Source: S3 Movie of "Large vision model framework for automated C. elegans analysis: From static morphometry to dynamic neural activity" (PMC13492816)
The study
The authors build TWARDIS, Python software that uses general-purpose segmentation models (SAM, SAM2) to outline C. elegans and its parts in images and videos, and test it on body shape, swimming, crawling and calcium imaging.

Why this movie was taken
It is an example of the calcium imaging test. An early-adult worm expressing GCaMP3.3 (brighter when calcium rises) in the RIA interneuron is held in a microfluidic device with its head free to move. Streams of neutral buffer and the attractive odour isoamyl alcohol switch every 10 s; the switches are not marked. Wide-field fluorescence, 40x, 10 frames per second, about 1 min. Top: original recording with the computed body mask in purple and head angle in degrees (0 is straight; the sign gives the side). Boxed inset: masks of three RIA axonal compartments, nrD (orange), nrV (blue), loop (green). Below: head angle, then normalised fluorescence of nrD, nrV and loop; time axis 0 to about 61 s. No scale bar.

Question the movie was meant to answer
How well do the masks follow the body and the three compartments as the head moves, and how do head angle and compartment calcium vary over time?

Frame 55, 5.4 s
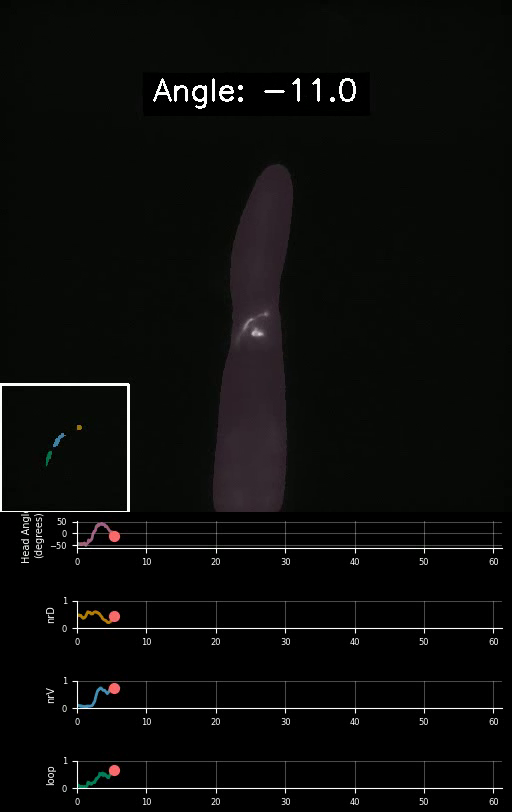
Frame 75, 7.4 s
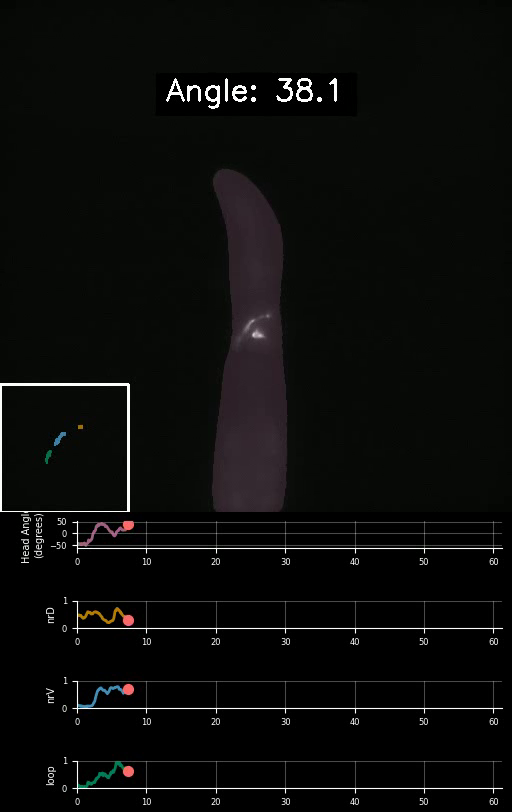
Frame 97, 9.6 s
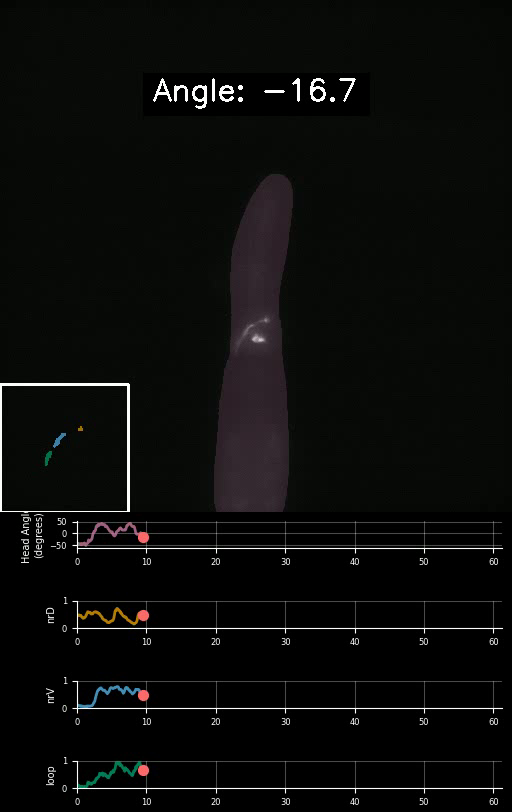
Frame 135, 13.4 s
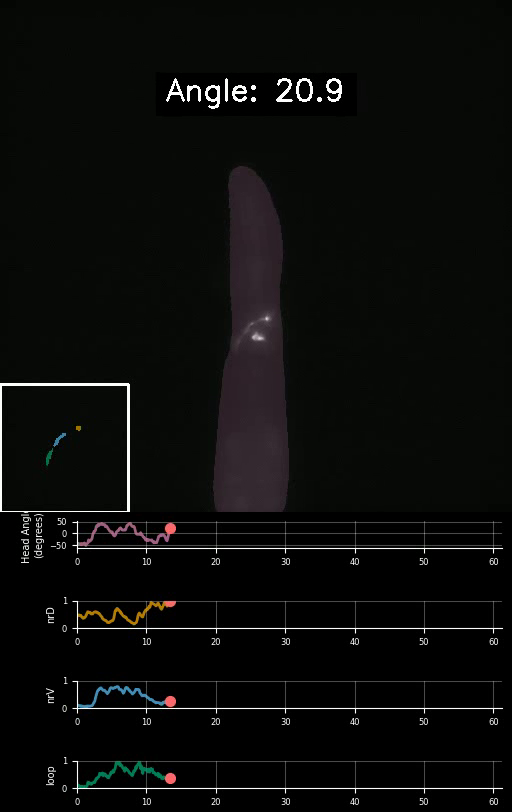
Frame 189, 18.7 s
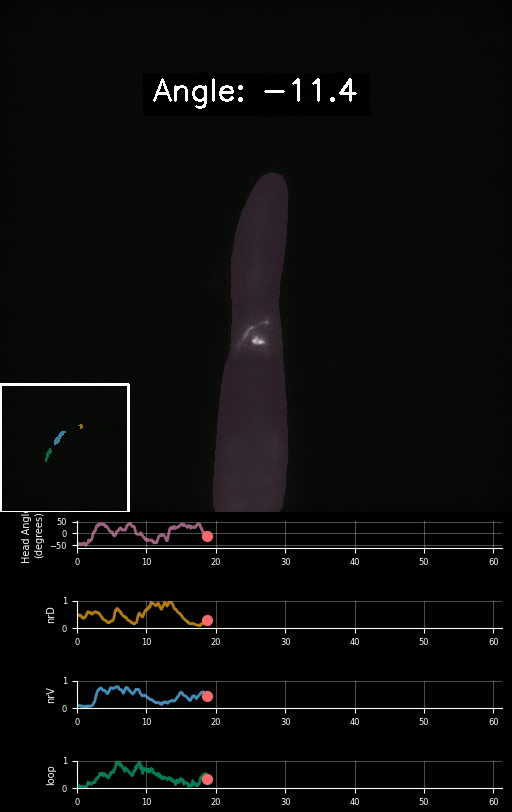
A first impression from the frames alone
Shared RIA calcium rises go with release from ventral bends, but mostly not with release from dorsal bends. Seen: all seven releases from a ventral bend (near 4.5, 8, 17.5, 25, 38, 44 and 54 s) bring a loop rise, usually with nrV and the probable cell body. Dorsal releases near 13, 20, 33 and 60 s bring little or none, and 51 s is the clear exception. Known: SMD feedback should split nrD from nrV, and loop calcium is mainly attributed to sensory input, so a side-selective link between loop and movement is not expected. Inference: the loop or whole axon may receive a signal tied to ending one kind of bend, or a whole-axon event may itself help end ventral bends. One worm, few events, and a position-dependent focus change are the limits.

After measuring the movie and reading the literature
One worm cannot link calcium to bend side
In this one worm a nerve cell's calcium rose at six of seven swings away from a ventral bend but also at two of seven or eight swings away from a dorsal bend, and neither a side preference nor unmarked odour switches could be established as the reason.

Neither the side-selective reading nor the odour reading can be decided from this movie. Switch times are unmarked, the other recordings are not available here, and the tests that could be run were not significant or only borderline.

RIA is a head interneuron whose axon carries local calcium in nrV and nrD that follows bending, and whole-axon calcium entering through the loop. The plotted loop rises at 6 of 7 ventral releases; the 54 s one is a ripple on an earlier plateau. It also rises at 2 of 8 dorsal releases, one of them missed by the first reader. The side difference gives p=0.03-0.06 depending on the event list and 0.009 by circular shift. Loop rises are visible in the pixels, 21-33% at those six releases. But in the same pixel measurement dorsal releases average as much, perhaps inflated by neighbouring nrV, and the cell body rises at least 10% at 4 of 7 ventral and 3 of 7 dorsal releases. Nearby tissue also brightens 3-4% at ventral releases only, a small posture bias. Loop does not follow head velocity or angle.

The best single account, at about 45%, is known odour-evoked and spontaneous whole-axon events added to movement signals. Streams switch every 10 s, so removal recurs every 20 s. Three of nine fast loop rises, at three of the four largest ventral-release events, occur at 5.3, 25.3 and 44.4 s. Six of nine do not fit. The phase was fitted to these traces; chance gives as good a match with p=0.13-0.43, or 0.81 at the tightest tolerance. Compartments rise together at 2 of 3 inferred removals and fall together at 2 of 3 inferred onsets. Removing releases near inferred switches leaves a side difference of 0.05-0.12 (p=0.17-0.33), but this discards the largest ventral events and is circular.

The nearest work, PMC6325537, reports that odour removal raises calcium throughout RIA and triggers withdrawal from bends on either side, that nrV leads nrD in ventral bends, and no overall loop-movement relation across 126 trials. The nrV, loop, nrD order appears at 4 of 6 ventral releases here.

The source paper plots this recording's head angle in Fig 4G, which I could not open; S1-S3 Figs show no calcium. What could be new is a ventral preference of events without a switch: three events against two in one worm. S4 Data with switch times would test it.

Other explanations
1) Spontaneous whole-axon events aligned with a few turns by chance: about 30%. For: 6 of 9 rises off the grid; side test p=0.03-0.06 from a pattern picked by eye; loop-velocity r about 0. Against: circular-shift p=0.009.
2) Side-selective signal tied to ending a ventral bend (first reader): about 18%. For: 6 of 7 vs 2 of 8; 8, 18, 38 s off the grid. Against: 2 dorsal counterexamples, 1 ventral failure, soma 4/7 vs 3/7, pixel means equal. Excluding releases near inferred switches the difference is 0.05-0.12, p=0.17-0.33; this exclusion removes the biggest ventral events, leaves as few as 3 and is circular, so it does not refute it. Published: no overall loop-movement relation, equal gating on both sides.
3) Posture, focus or glow alone: about 7%. For: flank brightens side-selectively; loop is dim at the body edge. Against: 3-4% flank vs 21-33% loop at the six positive releases.
Cause vs effect: loop onset relative to release was -0.6 and -0.9 s (baseline-sensitive), 0 to 0.1 s in four; undecided.

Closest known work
PMC6325537 (opened; Ouellette et al. 2018 eNeuro, gate-and-switch model). Same: IAA removal raises calcium through the whole RIA axon including loop, presentation lowers it; removal while the head is bent triggers withdrawal; in ventral bends nrV peaks with withdrawal and nrD lags; spontaneous loop events are common. Differs: n=126, known switch times, effect equal on both sides, no overall loop-movement relation. Left as new: only a possible ventral preference of off-switch events, not established here. Hendricks et al. 2012 unavailable; Liu et al. 2018 not found.

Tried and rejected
Fitting the inset masks to the frame failed (offset sd 3.5 px, r 0.23-0.62). A wider loop box was probably contaminated by nrV around 51 s. Angle correlations in a check were NaN and were redone in a check. My earlier wording that loop rises "mostly match" odour removal is withdrawn: 3 of 9 do and no timing test was significant. "All compartments fall together at odour-on" is narrowed to 2 of 3. The exclusion analysis is kept as inconclusive.

